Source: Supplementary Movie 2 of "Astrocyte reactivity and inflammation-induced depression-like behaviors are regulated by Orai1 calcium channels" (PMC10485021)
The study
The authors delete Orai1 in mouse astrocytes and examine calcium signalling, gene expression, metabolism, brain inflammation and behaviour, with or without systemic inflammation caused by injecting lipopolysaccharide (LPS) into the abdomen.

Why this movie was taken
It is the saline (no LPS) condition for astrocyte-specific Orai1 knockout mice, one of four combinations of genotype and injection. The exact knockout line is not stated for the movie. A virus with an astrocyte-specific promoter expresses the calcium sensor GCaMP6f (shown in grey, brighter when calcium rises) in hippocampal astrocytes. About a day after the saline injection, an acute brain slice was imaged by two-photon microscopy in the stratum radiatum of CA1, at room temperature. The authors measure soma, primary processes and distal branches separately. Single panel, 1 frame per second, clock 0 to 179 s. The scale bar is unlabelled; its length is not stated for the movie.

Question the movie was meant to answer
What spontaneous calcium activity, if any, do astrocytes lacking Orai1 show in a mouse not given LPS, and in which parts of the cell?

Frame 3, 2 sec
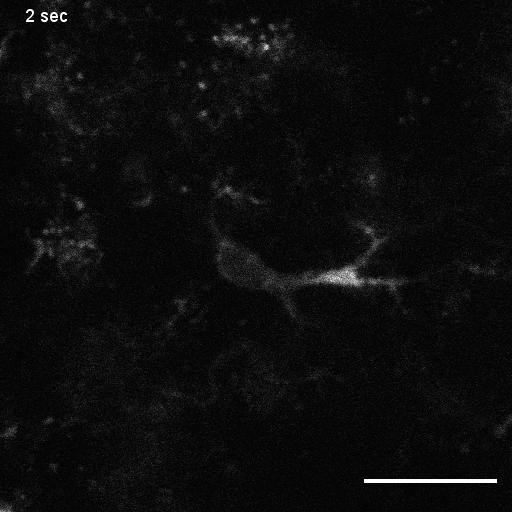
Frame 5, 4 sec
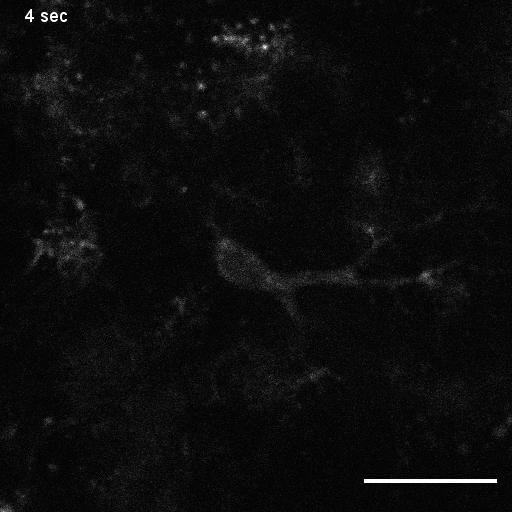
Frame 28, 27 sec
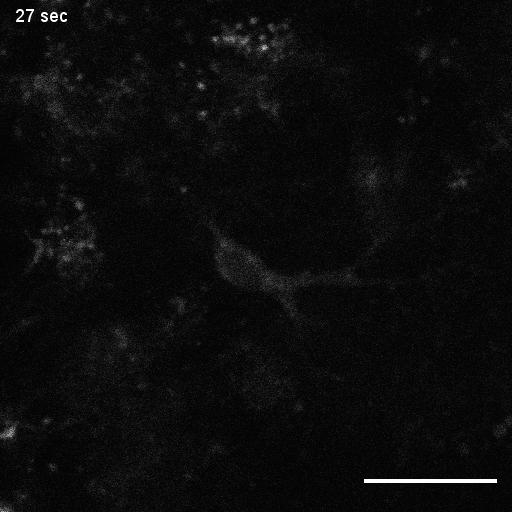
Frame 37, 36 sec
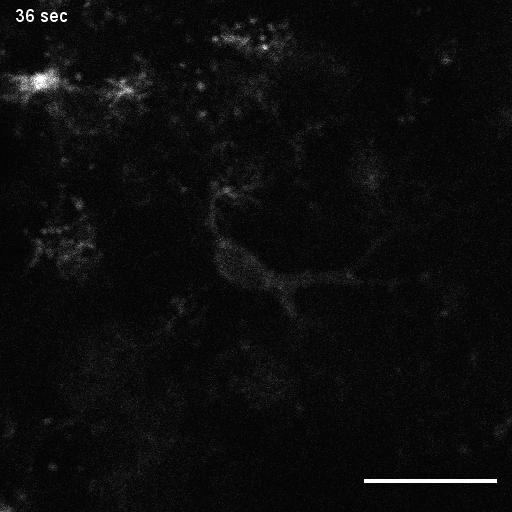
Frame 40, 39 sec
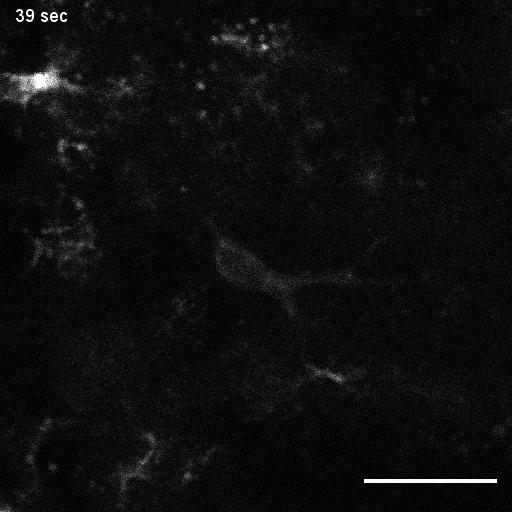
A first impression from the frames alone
Fork and distal branch point relay calcium with a similar delay of about 2 s, in either direction. Seen: the fork peaks at 2, 110 and 154 s, and the distal branch point follows at about 4, 112 and 156-157 s as the fork recovers. At 99-102 s the order reverses: the branch point leads and the fork peaks about 2 s later. The two sites are about 0.6 of the unlabelled scale bar apart. The branch point also fires alone several times, for example at 166 s. Known: IP3 diffusion with renewed store release gives regenerative spread, and branch nodes in hippocampal astrocytes are described as calcium hotspots. Inference: two excitable trigger zones may be weakly coupled through one thin process, with direction set by whichever fires first. A similar delay both ways in a cell lacking Orai1 would mean this spread does not need store-operated entry. With few relays and 1 frame per second, chance pairing remains possible.

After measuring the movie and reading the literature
Calcium waves run both ways along astrocyte process
In one astrocyte lacking the calcium channel Orai1, four of five strong calcium bursts at a fork were paired with one at the next branch point about 12 micrometres away within 1-2 seconds, three starting at the fork and one at the branch point.

What is missing comes first. There is no readable wild-type saline control, one frame per second is slow for delays of one to two seconds, and no test here separates spread inside the cell from parts driven in turn from outside. Whether spread needs store-operated entry is untested.

The cell is an Orai1-knockout astrocyte from a saline mouse. Its right-hand process forks, and one daughter divides again about 12 um out. Of five strong fork events, four pair with the branch point: outward at 2-4, 110-112 and 154-157 s, inward at 100-102 s. The fifth, at 176 s, has no partner before the movie ends, and eight of 12 branch-point events stay alone.

In two pairs the segment between is bright and fills in order, once each way. In the other two the link is faint; at 154-157 s the near and far halves rise 1.7 s apart and may be separate events. So a complete inward crossing was seen once. Two more branch-point events ran part-way inward and stopped.

The statistics are mixed. The five sites along the path rise in order in four of five fork events, against at most three after shifting (p = 0.006, sites chosen after seeing the data). None of 30 active boxes elsewhere pairs as often, though few are as active. Against this, simple pairing within 1-3 s gives p of 0.06-0.10, cross-correlation stays below the largest null value, and an automatic front detector called one of six events ordered, fewer than its null.

A fixed relay between two trigger zones is not supported. Half-rise lags run from 1.1 to 2.3 s, and a midway spot fires alone.

In Movie 3, one wild-type cell after LPS, the lower process shows three outward and two inward fronts of eight. Movie 4 shows two inward. Movie 1 shows none, but its events are long.

The paper reports that baseline activity is Orai1-independent and scores frequency and amplitude. Fig 6, Supplementary Fig 11 and Figure 10 of the review file show no timing between sites. The nearest known work already describes calcium events that start at branch-point nodes and sometimes reach the next; inward and outward spread is also known.

My reading is ordinary calcium waves with several starting points and frequent failure. What is left as new is one example in one Orai1-knockout cell.

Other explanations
1. Chance overlap of two active sites. For: 12 BP events in 180 s, p 0.06-0.20 with wider windows. Against: 4 of 5 ordered, null maximum 3; 0 of 30 control boxes. About 15% for all pairs; about 50% for 154-157.
2. Common or sequential outside drive. For: the lower process fires at 62, 102, 114 and 178 s, near fork or BP events; distal twigs fire at 157-160. Against: ordered filling both ways in two pairs. No test here separates drive from spread. About 15-20%.
3. Two trigger zones only, fixed 2 s relay. Against: midway node fires alone, lags 1.1-2.3 s, 176 s fails, two inward spreads stop. About 10%.
4. Artefact. Against: small slow drift, no repeats, little saturation. Under 3%.

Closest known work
Nearest: PMC7170846 (opened). Organotypic hippocampal slices: events start at nodes, most of which are branch points; 59% stay at one node; the rest reach neighbours, with amplitude ratio depending on shaft width; fewer events with 2APB or thapsigargin. The authors also allow sequential activation by an outside signal. Different: about 1 um spacing, not a knockout, 2-8 Hz. Left as new: only a 12 um example in one Orai1-knockout cell.
PMC11649242 (opened in part): cortex in vivo, inward to the soma and then outward; surge needs IP3R2. Different: sensory-evoked, through the soma.
PMC11089000 (opened in part): awake hippocampus, distal to soma over seconds. Different: average delays, mainly inward.
PMC10485021 (source, opened): baseline unchanged without Orai1; spread not measured.
PMC8533159 (opened in part): nothing relevant returned.

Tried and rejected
Fixed 2 s delay: lags vary. Only two zones: midway node fires alone. Every fork event relayed: 176 and 87 s are not. Knockout-specific: Movie 3 spreads both ways. Artefacts: checks. Movie 1 as control: re-measured with a rolling baseline; long events, no ordered front. Tests that failed to support my reading: cross-correlation, 1-3 s pairing (p 0.06-0.10), whole-path front detector (1 of 6, null mean 3.6).

